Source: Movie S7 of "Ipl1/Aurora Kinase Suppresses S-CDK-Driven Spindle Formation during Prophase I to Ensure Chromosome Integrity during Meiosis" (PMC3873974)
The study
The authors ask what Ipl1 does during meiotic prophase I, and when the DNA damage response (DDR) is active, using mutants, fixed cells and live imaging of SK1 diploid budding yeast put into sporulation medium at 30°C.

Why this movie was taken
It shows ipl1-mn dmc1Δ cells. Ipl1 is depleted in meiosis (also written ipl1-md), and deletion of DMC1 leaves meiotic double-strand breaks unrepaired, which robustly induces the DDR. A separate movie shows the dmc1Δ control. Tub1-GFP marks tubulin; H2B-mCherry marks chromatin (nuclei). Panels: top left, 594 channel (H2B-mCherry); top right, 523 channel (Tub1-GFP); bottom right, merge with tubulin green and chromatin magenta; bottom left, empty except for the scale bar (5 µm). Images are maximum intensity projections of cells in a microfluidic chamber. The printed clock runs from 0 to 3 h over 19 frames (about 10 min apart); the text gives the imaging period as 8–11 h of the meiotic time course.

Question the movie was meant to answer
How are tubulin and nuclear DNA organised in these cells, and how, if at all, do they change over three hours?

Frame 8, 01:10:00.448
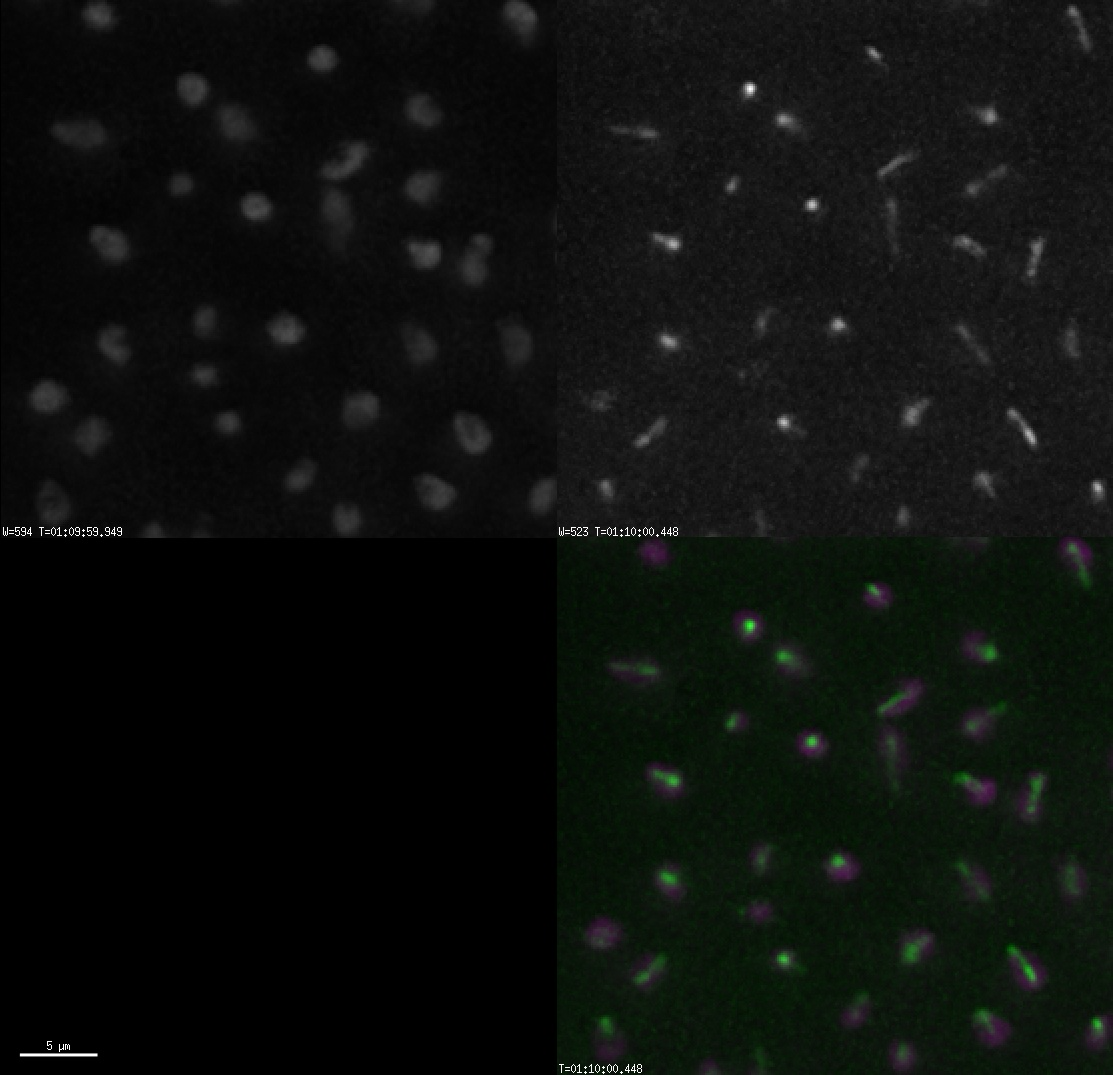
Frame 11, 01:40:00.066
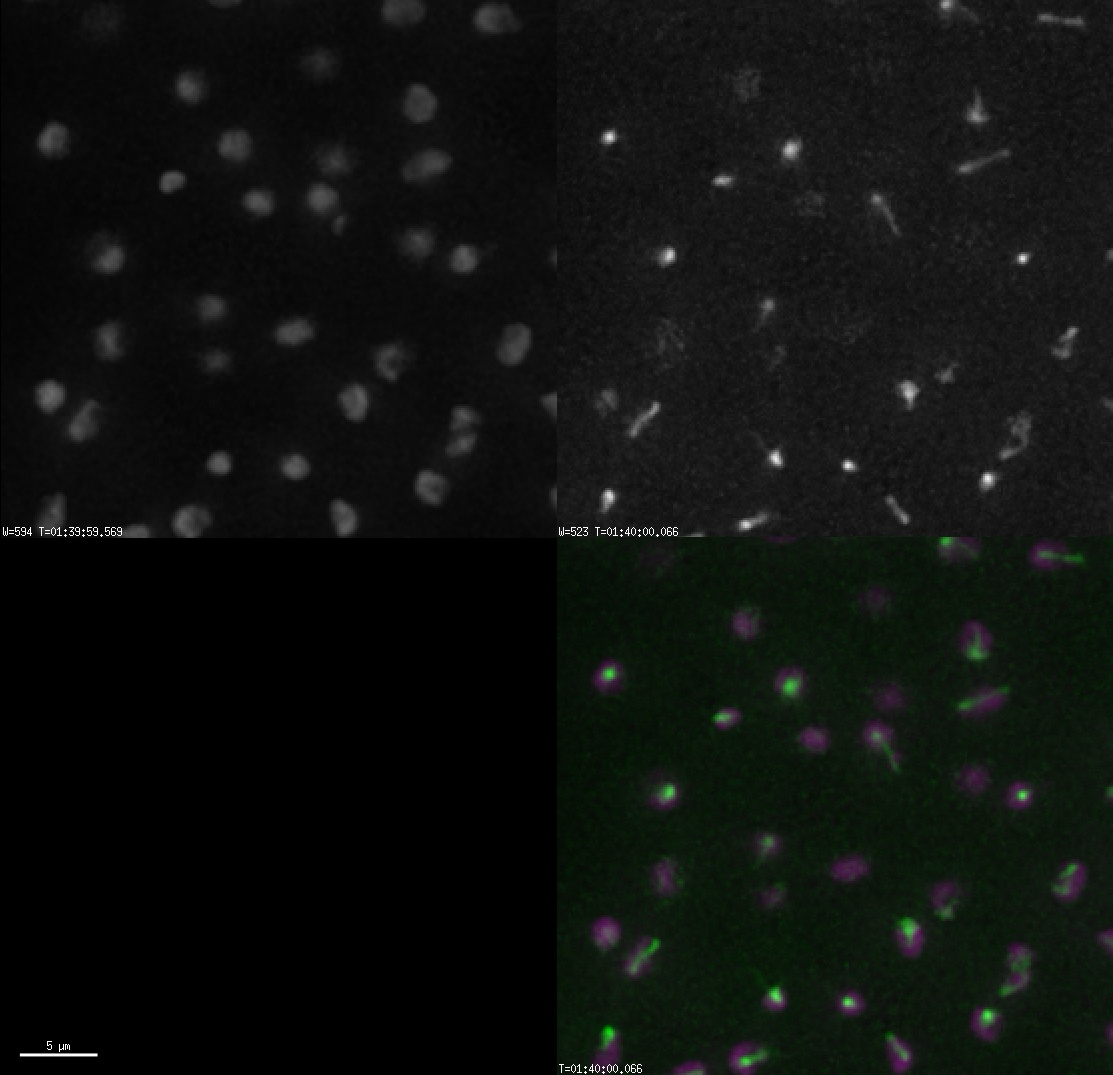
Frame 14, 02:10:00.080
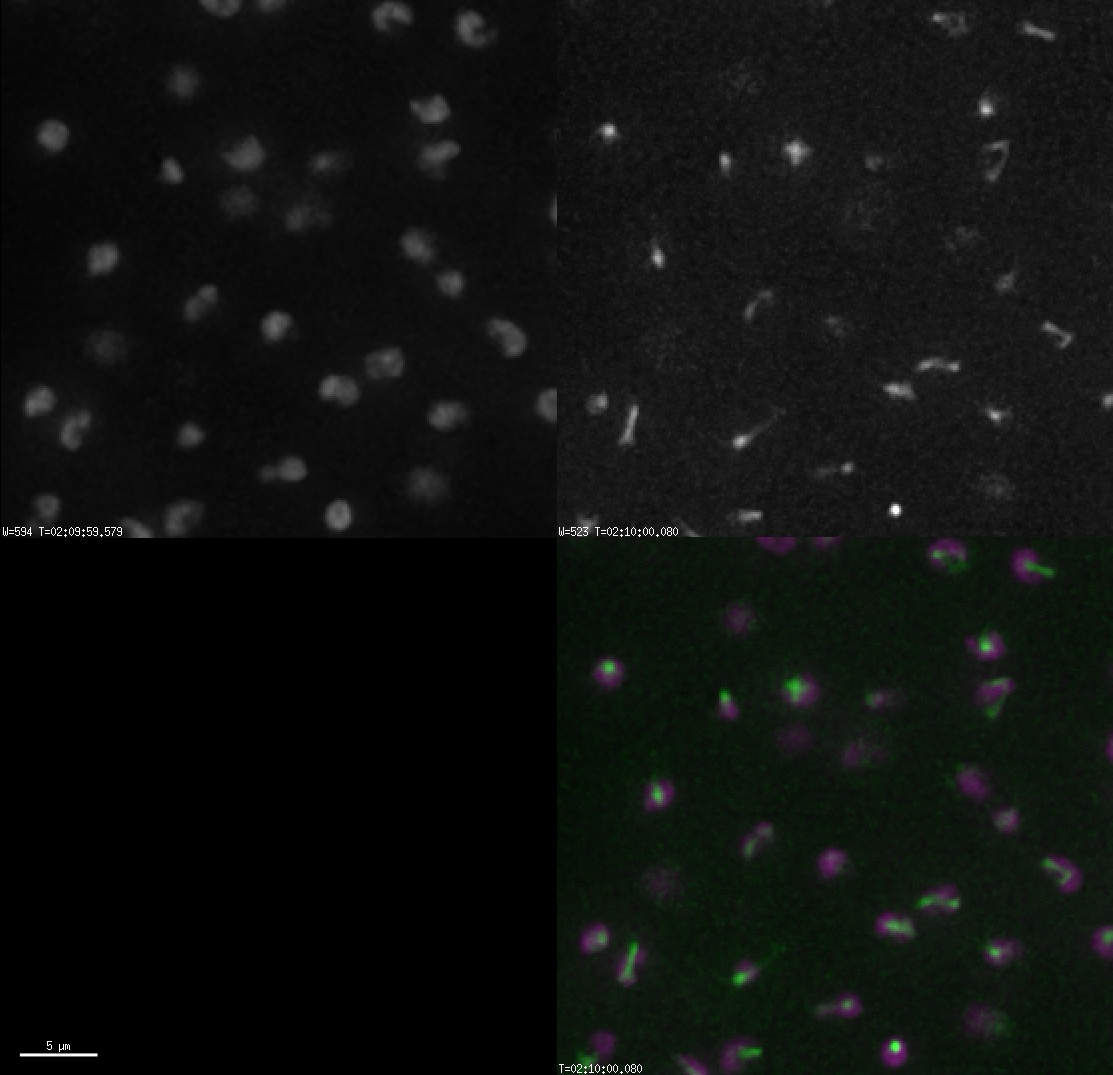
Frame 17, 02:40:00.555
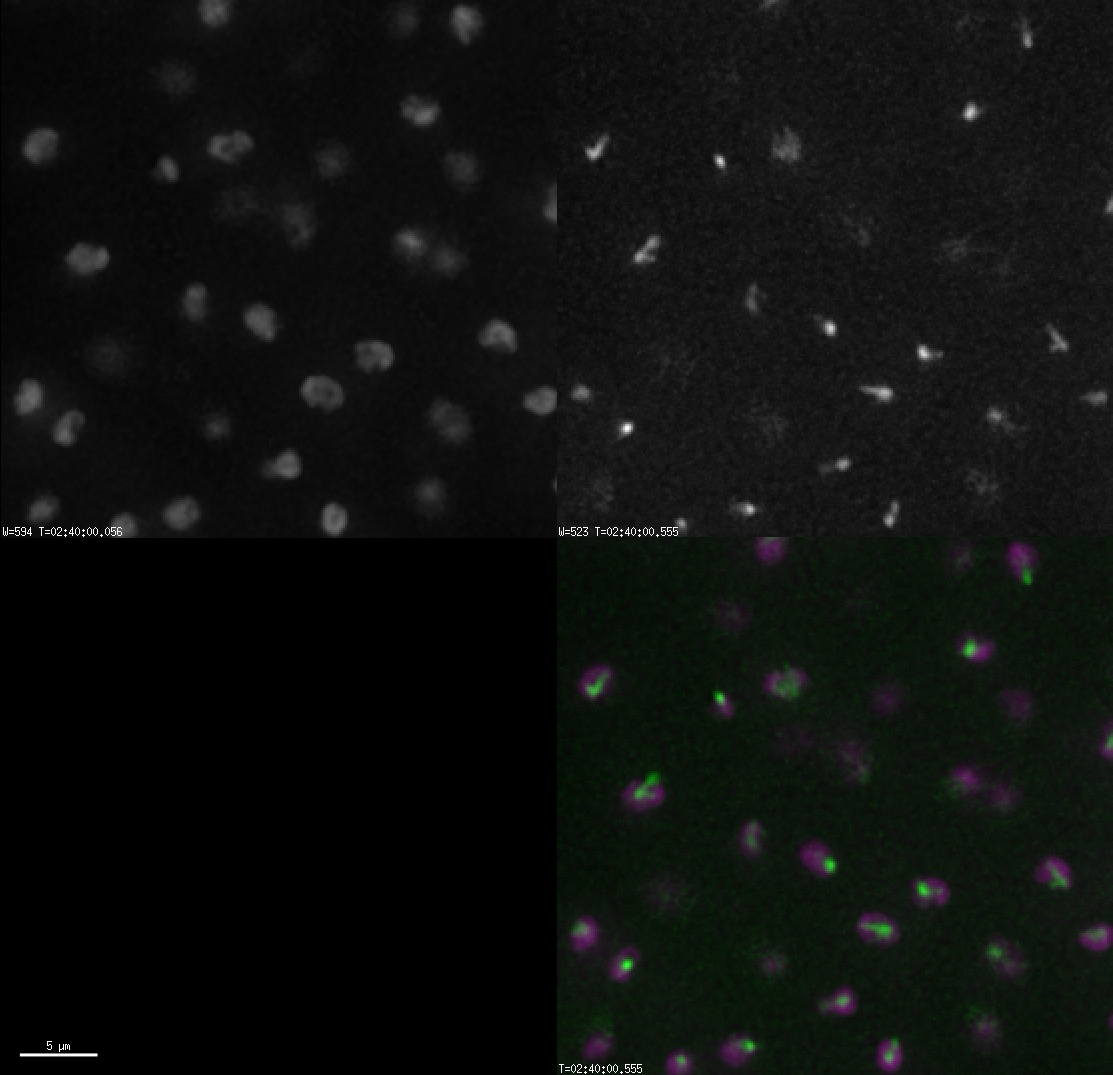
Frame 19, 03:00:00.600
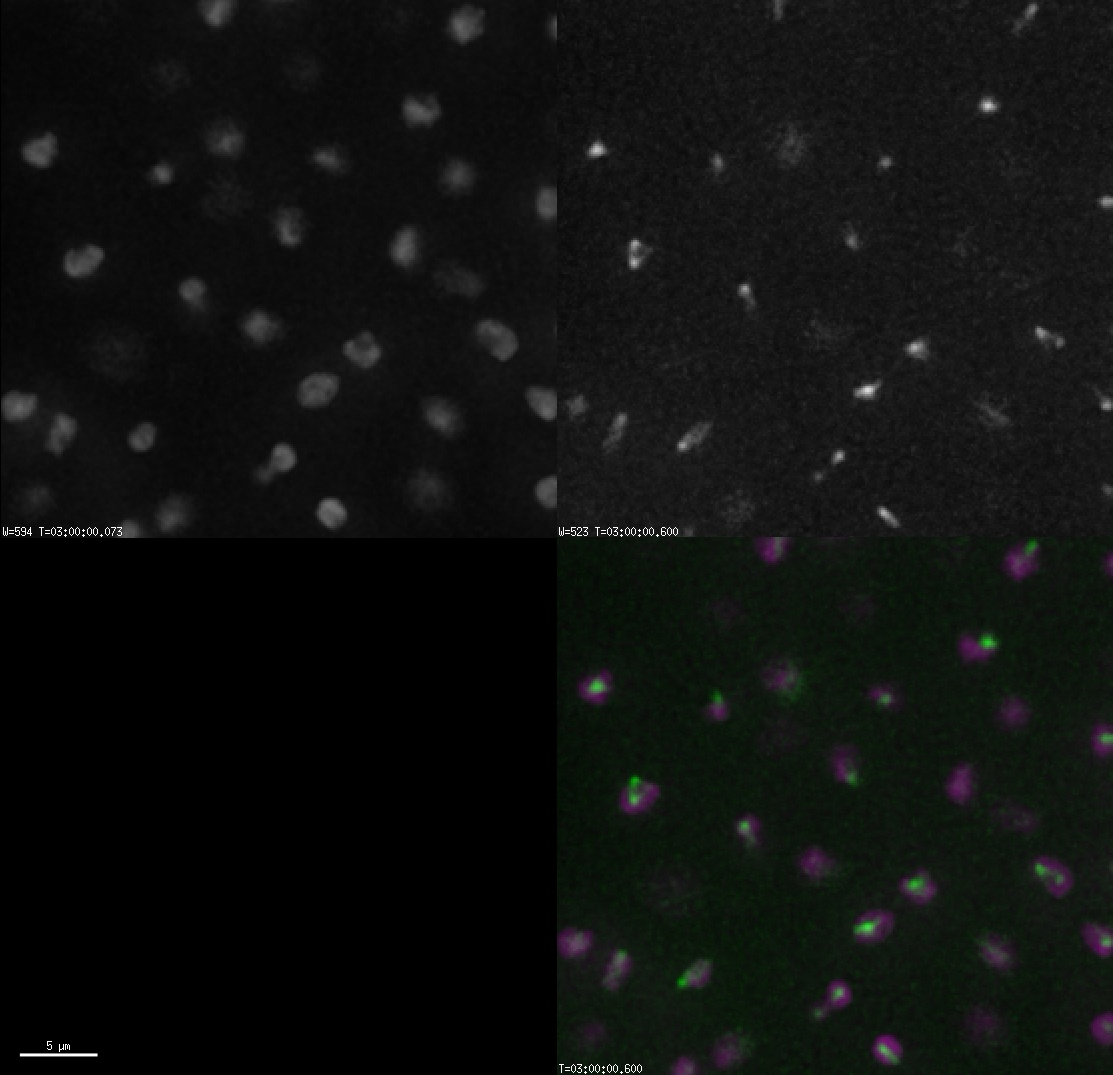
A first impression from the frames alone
Compact tubulin focus is lost and regained while chromatin stays bright. The nucleus alternates haze, focus, haze, focus at frames 14, 15, 16 and 17, with H2B-mCherry still visible. Even an arrested prophase cell is expected to keep a microtubule focus at its SPBs. Near-complete loss would suggest that nucleation or stability itself fails intermittently without Ipl1, a step beyond premature SPB separation. The SPB could instead rotate to the far side of the nucleus or out of the captured depth.

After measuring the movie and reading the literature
Vanishing tubulin spots may be out of focus
In one yeast nucleus lacking the kinase Ipl1 the bright microtubule spot really does come and go between 10-minute frames while the DNA stays visible, but the same happens in a few control nuclei that have Ipl1, so the movie does not show that microtubules fail without Ipl1 and a spot leaving the imaged depth is the likelier cause.

What cannot be tested comes first. Whether the microtubule focus is lost or merely out of depth needs raw z-stacks with a pole marker; every live image here is a maximum projection. Repetition in a second Ipl1-depleted field was not tested.

The observation is real in the nucleus the reader named. It has a focus or bar in 10 of 10 early frames, then haze in 5 of the last 9 (11, 13, 14, 16, 19) and a strong focus in the other 4. Tubulin peak alternates between 18-43 and 128-215 while chromatin is equally bright and sharp. Summed tubulin in haze frames is 0.35-0.40 of that in focus frames. Bleaching cannot explain this, since the focus returns.

The proposed cause, failure without Ipl1, is not supported. The same loss and regain with bright chromatin occurs with Ipl1 present: in two nuclei of dmc1Δ Movie S6 and one of Movie S9, seen by eye. Counted by one rule, it is in 3 of 28 tracks of S7 and 2 of 96 in four Ipl1-positive movies (p=0.076). The result depends on threshold: 1/28 against 1/96 (p=0.40) when strict, 8/28 against 5/96 (p=0.0016) when loose. The loose result, and the excess of H2B-bright haze (40/406 against 2/116 in S6 and 3.9-6.1% in the others), count against my reading. Against the direct control S6 no threshold shows a difference (8/28 against 2/9), but nine tracks give little power. The single Ipl1-depleted cell of S8 keeps tubulin in 19 of 19 frames.

The excess is confounded by depth. In S7, 30 of 31 detections with dim chromatin (peak below 40, frames 10-19) lack a focus, and tubulin peak follows chromatin sharpness (rho 0.69). H2B-bright haze is 0/81 in frames 1-4 and 13/87 in frames 15-19, as dim nuclei go from 15/124 to 30/130. I therefore infer, at about 65%, that the pole moves beyond the imaged depth. Against it: the target's chromatin never blurs, 4 of 9 of the brightest-chromatin detections are hazy, its tubulin falls further than in S6, and switching is not synchronous across the field (p=0.14). Real dispersal remains possible, general (15%) or Ipl1-specific (10%).

The paper describes elongation and collapse, scores live cells as dot or spindle, and plots a small 'No tubulin' class in another experiment, similar with and without Ipl1. Fig 7 adds no such class. Nine searches returned no equivalent claim.

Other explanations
(a) Real loss of nucleation or stability that depends on Ipl1 depletion, about 10%. For: H2B-bright haze 40/406 (9.9%) in S7 against 2/116, 22/562, 25/433, 14/228 in S6, S3, S9, S11; loss-regain tracks 8/28 against 5/96 pooled at the loose threshold (Fisher p=0.0016), 3/28 against 2/96 at the middle one (p=0.076), 1/28 against 1/96 at the strict one (p=0.40). Against: versus its own control S6 there is no detectable difference at any threshold (8/28 v 2/9 p=1.0; 3/28 v 1/9 p=1.0; 1/28 v 1/9 p=0.43), though 9 control tracks give little power; S7 has strong late defocus; S8 19/19 frames keep tubulin. (b) Real dispersal not specific to Ipl1, such as prolonged arrest or collapse, about 15%. For: H2B-sharp events in S6 and S9. Against: no z data. (c) Many weak foci, the paper's 'Multiple SPB' class (Fig 5B), about 7%. For: speckled haze looks similar. Against: speckles are the size of background noise. (d) Other imaging causes (stage jump, bleaching, scaling), about 3%. Bleaching is excluded for the target because foci return. Nuclei 2, 13 and 19 all regain a focus in frame 12, but co-switching is not significant (p=0.14; target v others r=0.44, p=0.20), which also counts against a field-wide focus jump as the cause.

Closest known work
PMC3873974 (source, opened): nearest; same cells, spindles that collapse to a dot, and a 'No tubulin' class in another experiment; intermittent loss of the focus is not described in the passages read. PMC3525924 (opened, selected passages): premature M-cyclin expression drives SPB separation and spindles in yeast prophase I; no focus loss in the passages read. PMC6215409, PMC9672857 (abstracts only, not opened): mitotic SPB phosphorylation and tubulin level; no intermittent loss in the abstracts. What is left as new is only an undescribed loss-regain pattern in 3 of 28 S7 tracks (middle threshold), without a shown cause.

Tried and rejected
H2B defocus in the same frames as the cause for the target: rejected, H2B peak, total and sharpness do not differ. Haze size and offset as discriminator: not decisive. Field-wide switching: not significant. First pass on S3 used a wrong pixel scale and was replaced; the S3 scale is estimated. The middle automatic threshold misses the S6 centre-left event seen by eye, so control counts are minimum counts. Tracks in one field are not fully independent, and I tried three thresholds without correction.

